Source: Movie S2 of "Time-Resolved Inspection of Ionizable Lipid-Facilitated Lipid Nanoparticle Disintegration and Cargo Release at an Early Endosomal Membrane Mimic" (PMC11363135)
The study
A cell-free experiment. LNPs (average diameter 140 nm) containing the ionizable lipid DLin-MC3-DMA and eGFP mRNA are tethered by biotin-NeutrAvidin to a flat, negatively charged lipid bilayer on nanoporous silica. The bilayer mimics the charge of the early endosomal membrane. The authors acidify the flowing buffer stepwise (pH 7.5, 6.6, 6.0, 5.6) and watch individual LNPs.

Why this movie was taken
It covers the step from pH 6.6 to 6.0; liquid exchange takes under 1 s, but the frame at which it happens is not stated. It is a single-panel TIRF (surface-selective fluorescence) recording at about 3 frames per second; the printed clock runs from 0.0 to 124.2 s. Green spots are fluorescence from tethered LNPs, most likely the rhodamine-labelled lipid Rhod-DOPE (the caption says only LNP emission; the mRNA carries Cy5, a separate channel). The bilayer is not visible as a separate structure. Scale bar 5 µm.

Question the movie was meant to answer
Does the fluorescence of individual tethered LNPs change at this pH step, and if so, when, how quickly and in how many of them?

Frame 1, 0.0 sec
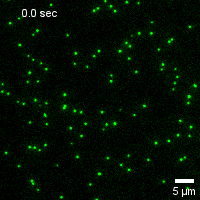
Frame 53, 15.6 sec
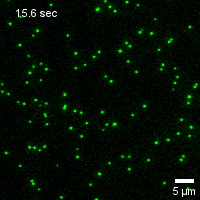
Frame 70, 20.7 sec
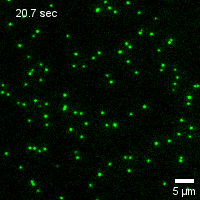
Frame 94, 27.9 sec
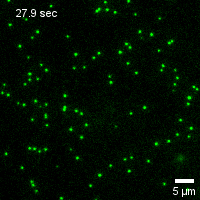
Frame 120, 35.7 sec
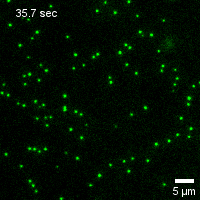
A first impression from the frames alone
Loss curve is sigmoidal and then stalls, with nearly half the particles left. Seen: one clear release before 20 s, more frequent losses after 21 s, a peak around 36-58 s at just over 1% of survivors per second, then a decline, with two losses in the last 20 s and somewhat under fifty spots left. Inference: a single constant barrier gives neither the rise nor the stall. The rise would fit a preparatory step such as arrest, or a late exchange. The stall would fit a refractory subpopulation, or a bilayer whose negative charge is progressively neutralised by spilled MC3, so that early fusions protect later particles.

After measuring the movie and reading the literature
Particle fusion starts late, then nearly stops
After the pH drop, 51 of 97 tracked particles burst one by one after a delay and then the losses almost stop; the paper already plots this curve, and this one movie gives no sign that early bursts protect the particles left behind.

LNPs held on a negatively charged membrane do not respond together when the pH falls to 6.0. They wait, then 51 of 97 are lost one after another, and losses almost stop with 46 intact. The first reader saw this correctly. At 45 of 51 losses a halo of dye is measurable, as expected for fusion; for the rest detachment is not excluded.

The movie appears to carry its own time stamp: at frame 57 (16.8 s) the image jumps and begins to drift, which I take as the liquid exchange. From there the loss rate climbs to about 1% of survivors per second, stays near it for roughly 48 s and falls about threefold or more. A one-step process fits poorly; a rising rate with a non-fusing fraction of 0.47 (0.37-0.56) fits best. That fraction hardly depends on when the clock starts. The number of steps does, and a Weibull form fits as well, so it is not established. One burst within a second of the marker is unexplained.

What would decide the cause of the stall could not be run: no density series, no fresh particles, one field. The evidence available favours a refractory subpopulation. The same particles carry over to the next movie, and 6-7 of 45 are lost at pH 5.6. At pH 6.6 counts hardly fall. Neutralisation of the membrane by spilled lipid fares badly: by calculation the lipid released equals about a tenth of the negative charge, and particles near earlier fusions are not protected. A uniform effect over the field remains possible. Against my own reading, brightness did not mark the survivors.

The curve is not new. Figure 1e plots it, Figure 4b shows the waits, and the text gives slow lipid exposure and particle differences as causes. A later LNP study and influenza work report similar waits.

One by-product may deserve a look. Fusions near each other are close in time: 28 of 39 particles with a fused neighbour within 5 µm had one fusing within 10 s, against 14.3 expected, and the effect survives stricter event selection and shuffling within small blocks. When, not whether, is clustered. The lags, mostly 2-10 s with a deficit at 10-20 s, do not clearly fit a trigger, and patchy bilayer or exchange is as likely. It is post hoc and from one field; I found no report of it in the searches or in the source figures. The paper's full ~600-LNP fields could test it.

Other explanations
1. Self-limitation by charge neutralisation: about 10%. Against: 0.018 fused per µm² times 4.5e5 available MC3 is 8e3 per µm², about 8% of ~1e5 POPS per µm² (12% with all MC3; 1% with the smaller LNP count of PMC9798854) (a calculation, not a measurement). The particle that fuses has, if anything, more earlier fusions nearby (z 0.7-2.7 across radii), and starting neighbours do not favour survival (0.90 fused vs 0.65 surviving within 2.9 µm, p=0.13). For: PMC9798854 proposes it for binding. A uniform effect over the field, or depletion of only the MC3-facing leaflet, is untested.
2. Late or slow exchange explains the rise: about 15%. Against: shift at frame 57. For: shape falls to 1.9 if exchange was at frame 80; waits trend across the field (rho -0.30, p=0.03).
3. pH drifting back: about 5%. Continuous flow; survivors mostly hold at pH 5.6.
4. Bleaching, drift or merging artefact: under 3%.
5. One-step after a fixed dead time: AIC 592.0, or 590.3 with a non-fusing fraction; disfavoured.
6. Neighbour-driven or patch-driven timing shaping the curve: possible, see the novel case; it would explain the bunching but not who survives (same-fate pairs p 0.33-0.83).

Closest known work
Nearest: PMC11363135 (source, opened): same curve, delay, plateau and heterogeneity explanation. Left as new: the fitted non-fusing fraction, the 8-12% charge estimate and the neighbour test; these are analysis, not a new phenomenon, except possibly the local timing.
PMC9798854 (opened): MC3 LNP binding to a 6% POPS bilayer saturates at ~0.05 per µm², ascribed to neutralisation or lipid accumulation. Same self-limiting idea; it concerns binding, not fusion of tethered LNPs.
PMC12673520 (opened by keyword): tethered LNPs, median wait 36 s at pH 6.0, more fusion at each lower pH, 41% in total for pristine LNPs. Same kind of curve.
PMC3578201 (opened by keyword): influenza virions, gamma waits with about 3 events; the neighbours that cooperate are proteins inside one contact patch, not separate particles.
PMC12547743, PMC12709397 (abstract openings only): Sendai waits exponential with few fusing; hypoexponential models.

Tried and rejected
Raw spot loss as a fusion count: mobile tethered LNPs merge and swap; 15 track ends removed. An automatic halo detector finds known bursts in S2 but also fires on moving spots in S1 and S3, so not used for counts. Arrest as the preparatory step: the mobile tail of position spread falls from 0.55-0.61 pixels (frames 80-120) to ~0.24 by frame 180, in survivors and later losers alike, so it fits in time but does not predict who fuses. Same-frame coincidences: 8 pairs vs 4.8, p=0.10. Clustering at lags up to 1 s: not significant. Clustering at 20 µm: not significant. Spatial clustering of fate: none. Brightness against fate: p=0.26.

